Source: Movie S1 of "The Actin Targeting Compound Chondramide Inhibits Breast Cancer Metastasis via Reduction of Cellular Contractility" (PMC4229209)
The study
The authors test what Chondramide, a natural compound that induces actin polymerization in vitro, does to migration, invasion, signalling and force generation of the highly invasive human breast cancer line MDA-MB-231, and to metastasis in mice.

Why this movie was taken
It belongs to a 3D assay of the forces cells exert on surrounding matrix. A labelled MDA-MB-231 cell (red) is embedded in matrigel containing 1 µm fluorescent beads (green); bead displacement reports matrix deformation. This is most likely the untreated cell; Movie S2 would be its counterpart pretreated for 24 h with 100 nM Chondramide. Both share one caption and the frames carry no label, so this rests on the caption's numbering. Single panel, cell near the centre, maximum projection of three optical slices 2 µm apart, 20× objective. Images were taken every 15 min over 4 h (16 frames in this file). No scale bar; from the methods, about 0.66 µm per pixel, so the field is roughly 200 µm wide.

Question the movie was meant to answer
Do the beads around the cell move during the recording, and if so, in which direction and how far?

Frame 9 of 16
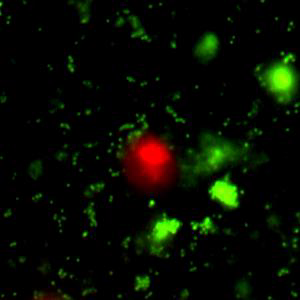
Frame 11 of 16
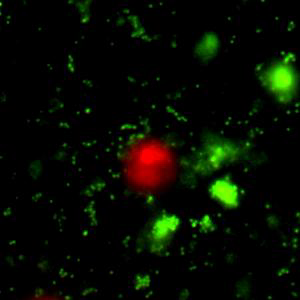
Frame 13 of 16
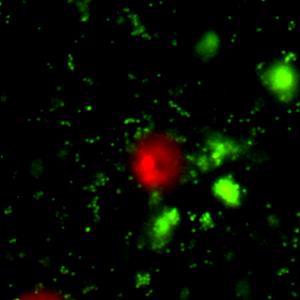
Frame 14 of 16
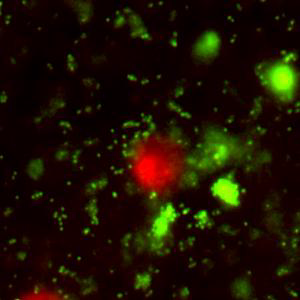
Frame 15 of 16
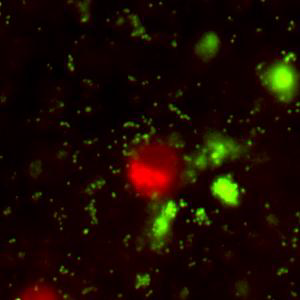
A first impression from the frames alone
A bead clump turns to point at the cell and is drawn out, as if pulled along a narrow path. Seen: the clump lies sideways at first, then turns and lengthens until its long axis points at the lower pole. Its near end rises much more than its far end (notes: about 15 versus 5 µm, about 35° of swing), mostly in frames 13-16. A hazy strand of bead material lies between clump and cell from about frame 13. Known: cells in fibrous gels can transmit force along narrow aligned tracts or thin protrusions. Inference: a radially symmetric pull on soft matrigel would not easily rotate and stretch one clump like this, so a thin unlabelled protrusion or a tract of aligned matrix may be pulling. Depth change in frames 14-16 could exaggerate the lengthening, but the turn begins earlier.

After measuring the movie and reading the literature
One-sided pull turns and stretches a bead clump
In the last hour of the recording of one cancer cell in gel, one end of one bead clump was drawn about 10 µm towards the cell while its other end stayed put, so the pull was uneven there; the movie does not show what carried the pull.

This is one clump beside one cell, and what carried the pull could not be tested: there is no membrane, actin or matrix label, and no z-stack.

A tumour cell in Matrigel is expected to drag beads inwards. Here a clump below the cell also turned and lengthened. With equal-area masks its axis went from about 25° to 63°, mostly after frame 12, and its length from 28 to 40 px in the last hour while it narrowed. Its near end moved 9.8 µm and its far end 0.8 µm; tracking forward and back gives the same. Among clumps followed in that hour, it alone lengthened by 30%: 1 of 6 in this movie, 0 of 13 in the presumed treated one. Turning is less special, since two treated-movie clumps turned 27-29°, though with unreliable axes. Drift is under a pixel. Display changes at frame 14, but the turn was under way and the length persisted when brightness fell back. Tilt out of the plane remains possible.

Two details of the first reading fail. The clump ends about 40° off the direction to the cell centre. The haze in the gap lies left of the drawn-out end and follows a bead that blurred there.

The inference of uneven pull survives, locally and late. Three of five landmarks at similar distance moved in by 12-26 px and two barely moved; the single bead's identity held in both directions. Against a stronger claim, validated sectors over the whole movie show no excess on this side, the paper's map shows its strongest motion elsewhere, the movers converge inside the cell, and neither a cell-centred nor a free point pull fits well. Unvalidated tracking hints at one-sided motion in the treated movie too. A protrusion, compacted matrix or uneven stiffness would all look like this.

Fig 6A uses this same cell as its DMSO example, and its velocity map has a fast spot beside the clump; the text reports only inward motion. Uneven, changing pull by MDA-MB-231 cells is published in collagen (PMC3316584), and local protrusive force in Matrigel in PMC9523704. What is left as new is a single case of a bead clump turned and lengthened, a modest example of known behaviour.

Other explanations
(1) Symmetric radial pull, about 8%. For: it can turn an oblique clump. Against: best cell-centred power law predicts 38 to 49° and shortening (22.9 to 20.4 px) against 63° and 31.0 px seen, rms 10 px. A free pull point predicts the length (32.7 px) but not the turn (43°), rms 6.6 px; its exponent is extreme and only five points were fitted, so neither point model describes the data and a local point pull is not positively supported. (2) Depth or focus change and out-of-plane tilt, about 17% as main cause, possible contributor. For: three-slice projection, brightness jumps, blurring beads. Against: both ends track forward and back, and 5 of 5 other S1 clumps did not lengthen at equal mask area. (3) Display scaling or drift, under 3%: equal-area masks, drift under 1 px. (4) Uneven gel or stiff aggregates steering an even pull, about 25% as the carrier of the unevenness (counted inside the best explanation); not separable here.

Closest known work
Nearest opened: PMC3316584 (passages): MDA-MB-231 in collagen, 3D bead tracking; invasive cells give anisotropic displacement fields, largest at the poles, and strain-energy changes precede turns of migration. Same: cell line, uneven and changing pull. Differs: collagen, elongated cells. Left as new: only that a roundish cell in bead-loaded Matrigel turned and lengthened one bead clump (n=1). PMC9523704 (passages): MDA-MB-231 protrusions in Matrigel displace tracer beads within minutes. Same: cell line, matrix, local force. Differs: nanoscale displacements during extension, not a 10-17 µm inward drag. Not opened beyond the search abstract: PMC4909212, collagen contraction fields of invasive breast cancer cells; PMC7374753, fibroblast lateral protrusions pulling fibres.

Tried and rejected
Validated dense tracking kept 64 of 218 spots and none on the moving patch, so five landmarks were chosen by hand and then tracked forward and back. Unvalidated grid tracking put the largest motion at lower right in S1 (21.9 px), but the validated tracks do not show it, so it is not used; it also gave one-sided motion in S2 (about 6 px in the right and upper-right sectors, about 0 elsewhere), so unevenness may not be special to the untreated cell. A strand joining clump tip and cell was looked for and not found: the haze is offset. Point-pull models fit poorly.

